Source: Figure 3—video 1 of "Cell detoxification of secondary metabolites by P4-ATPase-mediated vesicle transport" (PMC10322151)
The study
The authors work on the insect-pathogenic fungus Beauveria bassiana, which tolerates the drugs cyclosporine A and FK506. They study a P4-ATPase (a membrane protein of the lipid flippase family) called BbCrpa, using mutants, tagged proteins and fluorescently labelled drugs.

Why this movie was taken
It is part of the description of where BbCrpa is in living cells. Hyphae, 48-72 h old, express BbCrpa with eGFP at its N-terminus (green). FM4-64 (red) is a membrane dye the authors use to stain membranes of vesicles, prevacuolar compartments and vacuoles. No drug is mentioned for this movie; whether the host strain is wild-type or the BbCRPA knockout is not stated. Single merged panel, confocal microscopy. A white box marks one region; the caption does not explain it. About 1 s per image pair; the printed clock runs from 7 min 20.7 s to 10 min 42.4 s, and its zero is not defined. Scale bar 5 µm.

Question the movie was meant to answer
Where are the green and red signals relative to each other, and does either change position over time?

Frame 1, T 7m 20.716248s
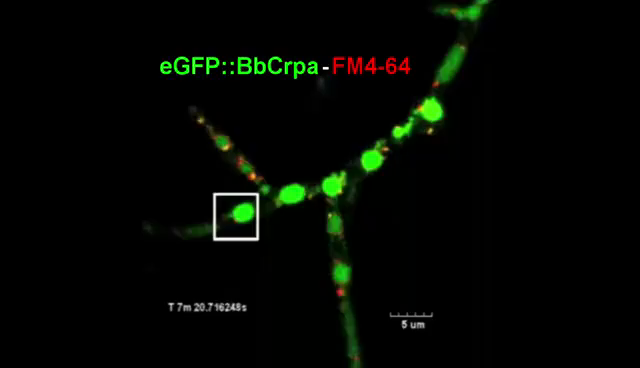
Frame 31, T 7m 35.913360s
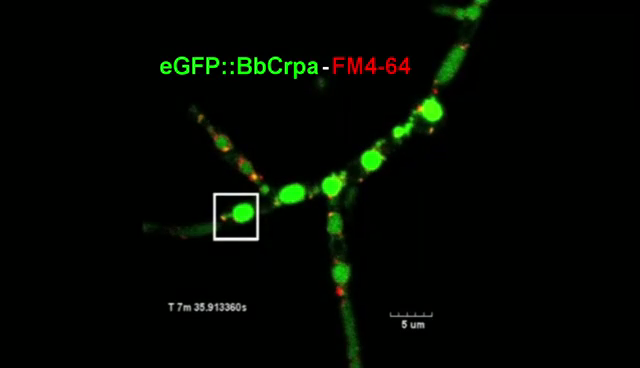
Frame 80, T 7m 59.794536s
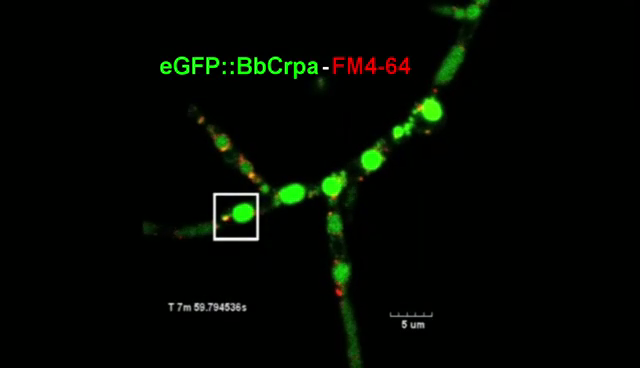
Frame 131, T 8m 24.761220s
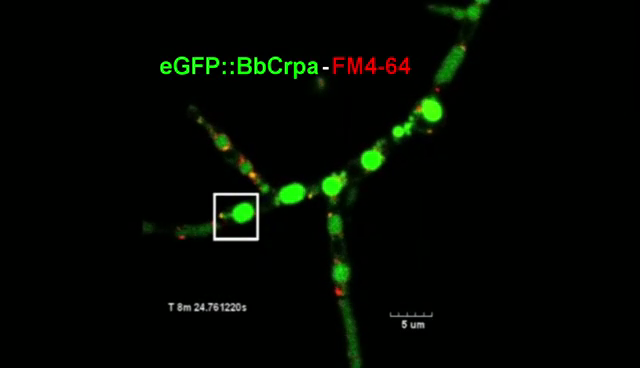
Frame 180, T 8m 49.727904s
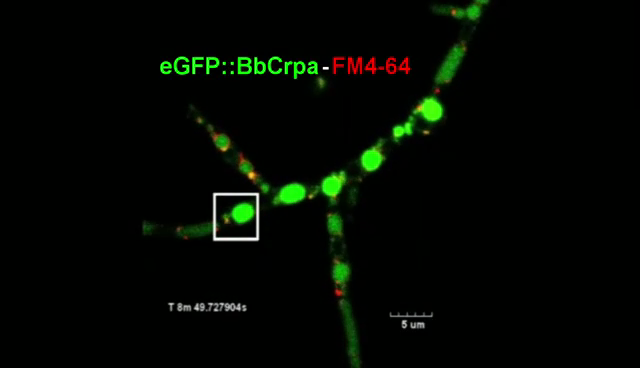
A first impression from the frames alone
N-terminally tagged flippase signal fills the bodies instead of outlining them. Seen: dim, unsaturated bodies are also filled with eGFP and show no bright rim. Established: P4-ATPase N-termini normally face the cytosol, so a resident vacuolar membrane protein should give a ring. Inference: BbCrpa may enter the lumen by multivesicular-body sorting or autophagy, or a stable eGFP fragment may accumulate, so the large pool may report turnover rather than where the enzyme works. If so, the small compartments could be the functional site.

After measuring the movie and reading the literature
Tagged flippase fills the vacuoles, not their rims
In living fungal threads, the green tag on a membrane pump fills the inside of vacuoles instead of just outlining them, which suggests but does not prove that much of the bright signal is tag taken into the digestive compartment; the paper's own figures already show the filling, but its text does not discuss what it means.

The deciding experiments for the cause (a blot for free eGFP; ESCRT, protease and atg mutants) cannot be done from images, and I found none in the paper. What follows separates the seen pattern from that untested cause.

BbCrpa is a membrane protein whose tagged tail faces the cytosol, as the authors say. Resident in the vacuole membrane, it should draw green rings. Instead 5 of 5 unsaturated side-branch bodies brighten steadily from edge to centre, with the rim never exceeding the centre in 78 sampled frames each. The large main-hypha vacuoles are clipped and say nothing. At about 2 µm the optics are near their limit: of five bodies fitted, filling is clearly better than a shell in one (the 2.9 µm vacuole of video 2), modestly in two, and nearly tied in two. Adding a weak rim improved all five fits. So the interior is filled, but a minor resident rim is not excluded. The red positive control worked at the one body tested, unevenly.

The paper's stills settle the spatial point: in Figure 3F, 5 of 5 arrowed vacuoles are solid green inside FM4-64 rings. This is the reader's own refuting test, and it did not refute. The filling is thus already displayed, described as accumulation in vacuoles.

Its meaning is less explored. Free eGFP and eGFP::Drs2p stay out of vacuoles. Eleven tail residues send mRFP in, and lysine 264 is needed for both this and that peptide's ubiquitination. Ubiquitin-directed delivery to the lumen is a known turnover route: stated for a permease in Aspergillus, the nearest case, shown with membrane reporters in plants, and seen with free GFP in ageing yeast without needing Atg1. The constitutive promoter and old, washed hyphae fit this. I give lumenal, ubiquitin-sorted and partly clipped tag about 65%. A clipped tail travelling without its pump is the main rival.

The evidence on function cuts both ways. The C-terminal deletion still fills vacuoles but gives no resistance, so the vacuolar signal does not report function. Yet the N-tail is needed for both entry and resistance, so the journey may matter. 'Small compartments are the functional site' remains possible and untested. Autophagy is not excluded: the Atg1 mutant was tested for drug resistance only.

Relatives differ: AtALA1 and AtALA7 are reported on the tonoplast, and rerouted yeast Dnf2 stays on the vacuole membrane. What remains new is small: a known kind of event in a new protein, shown but not discussed by its authors.

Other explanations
1. Soluble clipped tail: eGFP plus the 268-aa tail enters without the pump. For: tail::mRFP with no transmembrane part fills vacuoles by itself; the TM-containing N-deletion and eGFP::Drs2p look diffuse, which raises doubt that tags stay attached. Against: eGFP also marks TGN, Rab5 and Rab7 puncta and the apex. 20%; may coexist with the main reading.
2. Autophagy: for: old, washed hyphae. Against: Atg1 loss did not change CsA resistance, but eGFP delivery was not imaged, so it is not excluded. 15% as main route (a route, overlapping the main reading).
3. Blur or clipping making a ring look filled: for: large bodies clipped; 2 of 5 fits near tied and 2 of 5 only modest. Against: shells need more blur than the puncta show; video 2 large body; Fig 3F. Under 5% as the general cause; cannot be dismissed for S1 or the elongated body from video alone.
4. Mixed pool, lumen plus a minor resident rim: mixture fits improve in 5 of 5. Not excluded; compatible with the main reading.
5. Inverted topology: a lumenal-facing tag on a resident membrane protein would still give a ring. Under 2%.
6. General vacuole brightness or autofluorescence: free eGFP and eGFP::Drs2p leave vacuoles dark. Under 3%.
7. Overexpression overflow: gpdB promoter. Plausible contributor, untested.

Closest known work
NEAREST: PMC2884189 (opened, passages): Aspergillus nidulans AgtA-GFP in the vacuole lumen, stated to reflect normal permease turnover via the MVB. Same appearance and route in a filamentous fungus; differs in cargo (permease) and in having sorting mutants. What is left as new: only that a P4-ATPase tag behaves this way, and that is already displayed in the source.
PMC10322151 (source; opened): shows the pattern.
PMC3534617 (opened, passages): ubiquitin on PM or Golgi membrane reporters sends the tag to the plant vacuole lumen, blocked by dominant-negative SKD1. Against a simple transfer: its non-TM GFP reporters did not reach the vacuole, unlike the BbCrpa peptide.
PMC8176713 (opened, passages): yeast vacuolar membrane proteins move from rim to lumen with free GFP near stationary phase; ESCRT-dependent, Atg1-independent.
PMC5507667 (opened, passages): ESCRTs internalise ubiquitinated proteins at the vacuole membrane.
PMC6374077 (opened, passages): yeast flippase Dnf2-Lem3, diverted by GARP loss, stays on the vacuole membrane, not the lumen. Contrast.
PMC8571369 (opened, passages): Arabidopsis AtALA1/ALA7, same proposed detoxification, reported at PM and tonoplast. Contrast.
PMC5338921 (opened, passages): A. nidulans DnfA/DnfB-GFP apically polarised. Contrast.

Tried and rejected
Saturation as the cause: rejected for 5 of 5 dim bodies (no clipped frames); it is the reason the large main-hypha bodies were discarded.
Hidden ring by blur: rejected for the 2.9 µm video 2 body, disfavoured for S2 and NW1, undecided from video for S1 and the elongated body.
'No rim at all': rejected as too strong, since adding a rim improved 5 of 5 fits.
Faint red outlines on bright green bodies: not used as rims because grid-like codec fringes appear there.
Autophagy excluded by Atg1 data: rejected; only drug resistance was assayed.
Vacuolar green over time: not measured; clipped bodies make it uninformative.

